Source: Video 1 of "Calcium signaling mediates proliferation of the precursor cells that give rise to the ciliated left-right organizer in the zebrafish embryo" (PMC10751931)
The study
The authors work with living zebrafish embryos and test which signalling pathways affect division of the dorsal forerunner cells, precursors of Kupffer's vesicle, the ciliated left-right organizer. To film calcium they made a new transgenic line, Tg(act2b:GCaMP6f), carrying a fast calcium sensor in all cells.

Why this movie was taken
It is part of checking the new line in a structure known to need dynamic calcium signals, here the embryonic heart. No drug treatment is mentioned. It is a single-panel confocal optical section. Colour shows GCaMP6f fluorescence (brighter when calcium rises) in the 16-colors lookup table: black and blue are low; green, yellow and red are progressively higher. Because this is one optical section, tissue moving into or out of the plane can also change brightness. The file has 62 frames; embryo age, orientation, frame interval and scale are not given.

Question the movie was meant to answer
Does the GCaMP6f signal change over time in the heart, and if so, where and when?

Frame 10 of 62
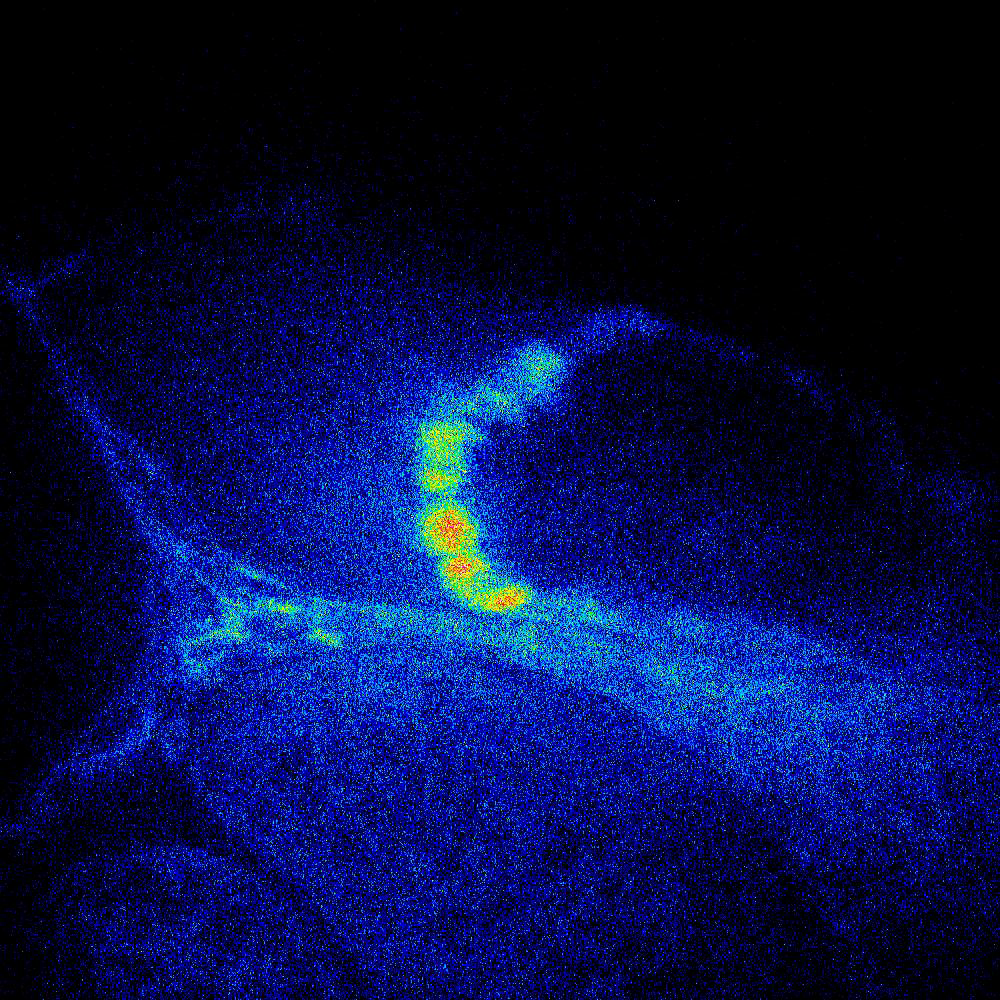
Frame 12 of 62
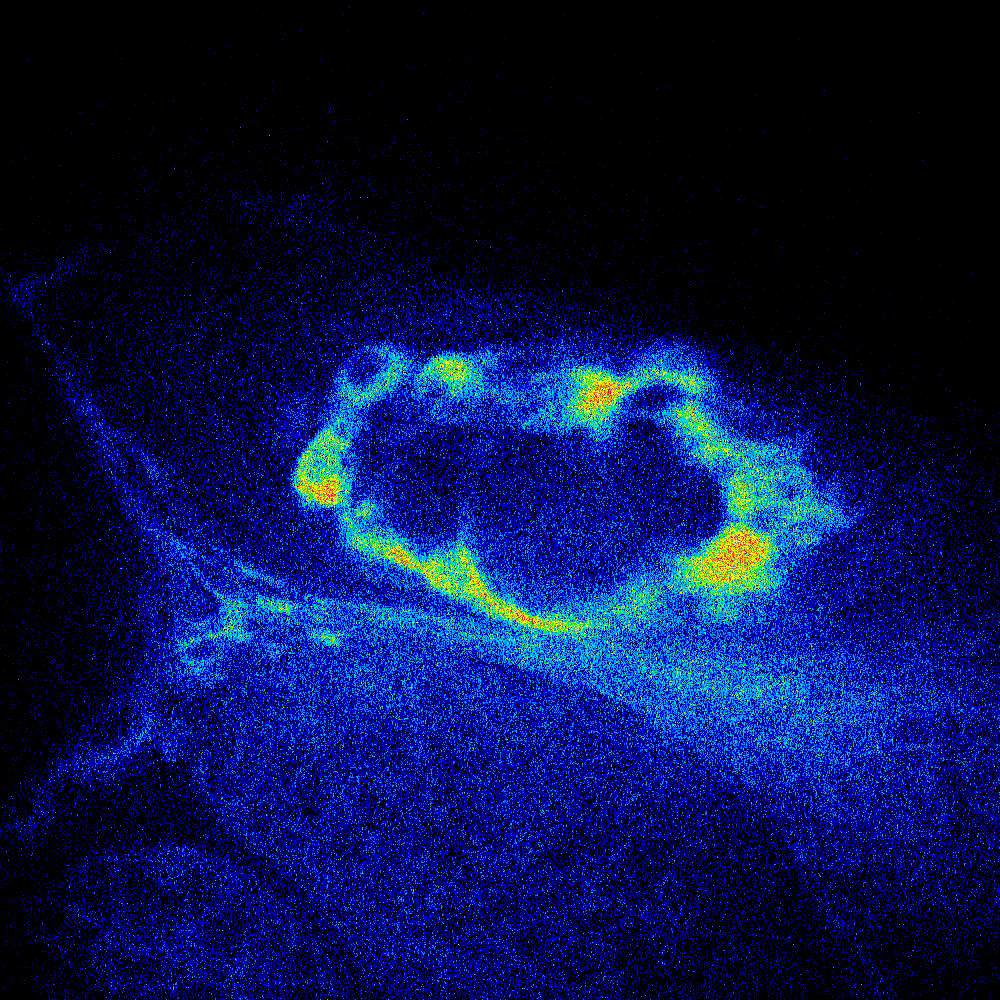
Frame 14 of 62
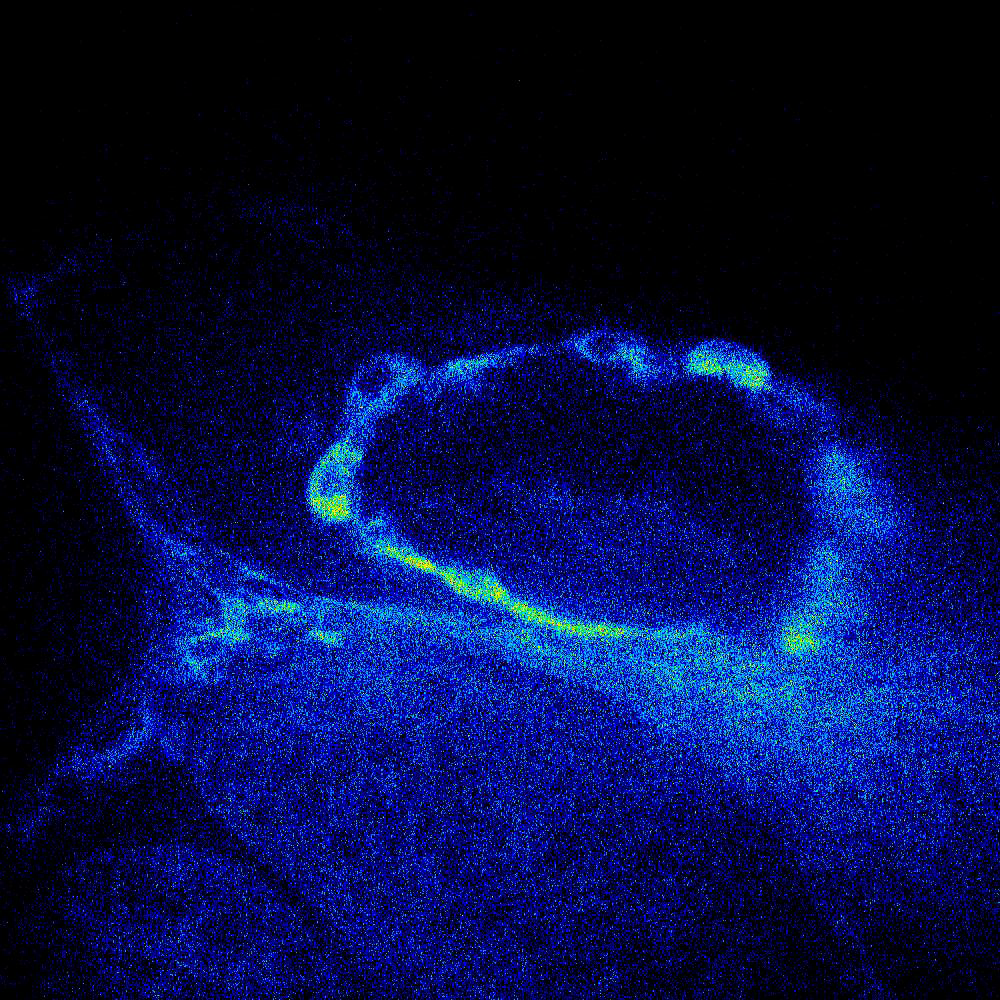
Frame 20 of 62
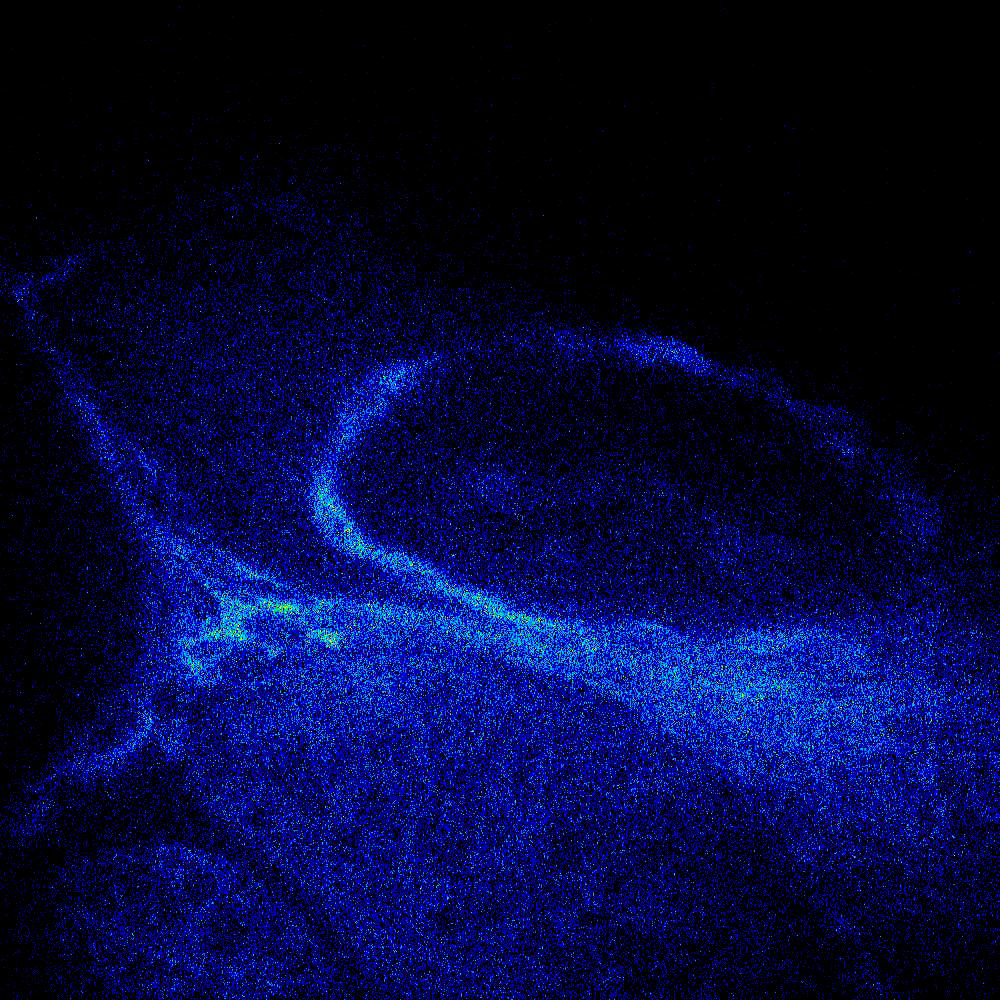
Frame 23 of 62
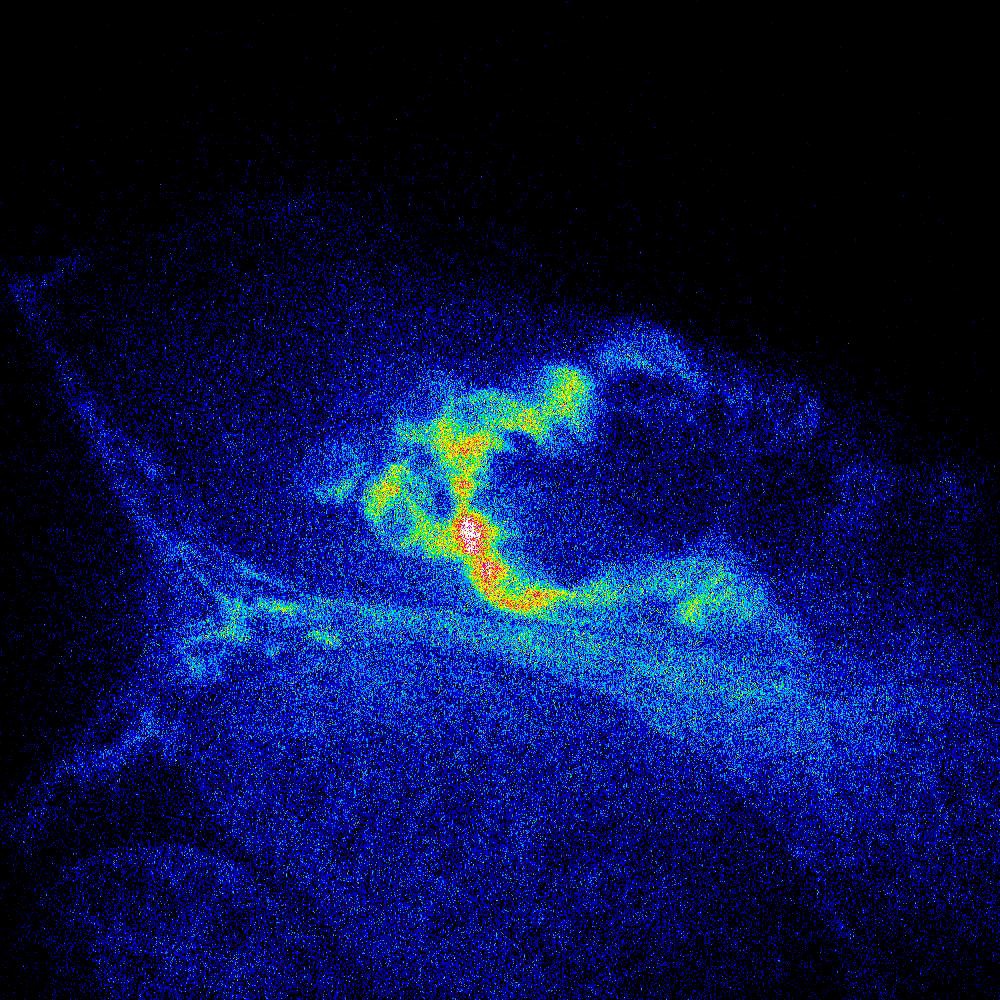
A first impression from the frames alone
The outer-wall calcium front appears to halt at one cell cluster for two frames while the deeper-side signal reaches the far corner. Seen: at frames 10, 34, 46 and 58 the high GCaMP6f on the outer side already ends at a bright cluster. One frame later (11, 35, 47, 59) it still ends at nearly the same place, beside resolved, puckered but dim cells, while the deeper-side signal has extended to the far corner. The cells beyond the cluster light one frame later (12, 48, 60). The earlier notes reported a lag; this is more specific, a front that stays put for a frame at a repeated place. Inference: weak gap-junction coupling, or a current-to-load mismatch where the wall thins or folds, could delay conduction here. The outer-far segment could then be invaded from both the cluster and the corner, with a collision between them. Alternatives: the wave advances as an oblique ring cut by one plane, contraction carries different cells to the same place, or the sensor lags.

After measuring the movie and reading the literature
Apparent calcium-wave halt is a timing artefact
In one beating fish-embryo heart the calcium wave seems to wait at one spot for a frame, but in all five beats the cells beyond it have already begun to brighten in that frame, which overlays several positions of a fast-moving wall.

What could not be tested comes first. The exposure time and frame rate are unknown, single cells could not be followed through the fast movement, and no other movie shows a heart. Everything below rests on five beats of one heart.

Each beat lasts about 12 frames, and nearly all the calcium rise and wall movement falls within two. In five of five beats the bright signal on the outer wall ends at a bright cluster, still ends there one frame later, and covers the far wall in the next. That description is right.

The halt does not survive counting the dim signal. Summed signal on the outer-far wall rises 3.7 to 5.1 fold in the very frame of the supposed halt, in five of five beats, reaching 40, 48, 75, 74 and 88% of the next frame's level. Resting wall is too dim to explain this. The percentage follows how early the camera caught that beat, judged from an earlier frame, with one near-tie. A front truly parked for a frame would leave the far cells at rest. By edge position, a low cut-off shows the front crossing in that frame in five of five beats, a middle one in three, and a high one in none. So the halt is what a high cut-off gives.

These frames also appear to overlay several moments. The left wall is seen in three places at once, the arriving copy brightening and the departing copy fading across beats. The dim far cells in frame 47 lie where the next frame's bright wall lies. Camera integration is the simplest inference; digital blending is unlikely because noise is independent. A two-position overlay fits the outer-far wall poorly in the two earliest-phase frames (R2 0.41 and 0.43), so that account is incomplete. Tissue entering the plane may add signal.

One modest effect remains. The deep corner is relatively brighter than the outer far wall in five of five beats. It therefore probably leads by less than a frame. An oblique cut through an asymmetric chamber would do this. Arrested zebrafish hearts show different speeds at inner and outer curvatures, with smooth ring-like activation (PMC5747520); earlier maps place slowing at the atrioventricular canal and outflow tract (PMC2430899).

The source paper says only that waves accompany contractions, and no figure viewed plots heart calcium.

Weak coupling, current-to-load mismatch and collision are untested and not needed. A slowing shorter than a frame is not excluded; I give it 4%. High-speed imaging of an arrested heart would settle it.

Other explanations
1) Ordinary wave through an obliquely cut, asymmetric chamber, deep side slightly earlier (about 75% as a contributor to the leftover lag; compatible with the best explanation). For: deep corner ahead in 5 of 5; published inner/outer curvature speed differences with smooth ring-like activation. Against: orientation and chamber unknown.
2) True local conduction delay at the cluster, from weak coupling or current-to-load mismatch (about 4%). For: same site in 5 of 5 beats, high-threshold pause, leftover far-wall lag. Against: far cells already rising in the 'halt' frame in 5 of 5, phase-graded. Cause wholly untested.
3) Out-of-plane movement (about 40% as a contributor). For: single section. Against: does not alone give three cross-fading wall copies.
4) Sensor lag (about 10% as a contributor): would delay all cells alike, so cannot single out one site.
5) Digital blending in the file (about 3%): noise independent between frames.

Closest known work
Nearest: PMC5747520 (opened in passages): cell-accurate Ca mapping of uncoupled zebrafish hearts, 36-52 hpf. Same: inner/outer curvature speed asymmetry; differs: contraction stopped, 3D, smooth ring-like activation; slow zones reported at proximal atrium and AV canal.
PMC2430899 (opened in passages): gCaMP maps; delay at AV canal, slowing at outflow tract; differs: chamber boundaries, not a mid-wall cluster.
PMC4161048 (opened in passages): spinning-disk voltage/Ca mapping, rapid ventricle; blebbistatin used to remove motion artefacts and sub-frame interpolation for timing.
PMC11118826, PMC8771564 (not opened; search openings): motion artefacts in beating zebrafish hearts.
Left as new: nothing established; only an unresolved sub-frame lag.

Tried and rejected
Digital blending and duplicate frames: none found. Wide-field blend of frames 46+24: explains 0.72-0.85 of variance, no better than a control blend at other phases (0.80-0.97), so it is not evidence for overlay. Curve correlations of 0.95-0.99 between regions are not used: everything follows beat phase. Angular map: outer edge advances smoothly but motion and ghosts are mixed. Conduction speeds not attempted: no frame rate or scale, and colour inversion is approximate. Cell tracking through the jump not possible.

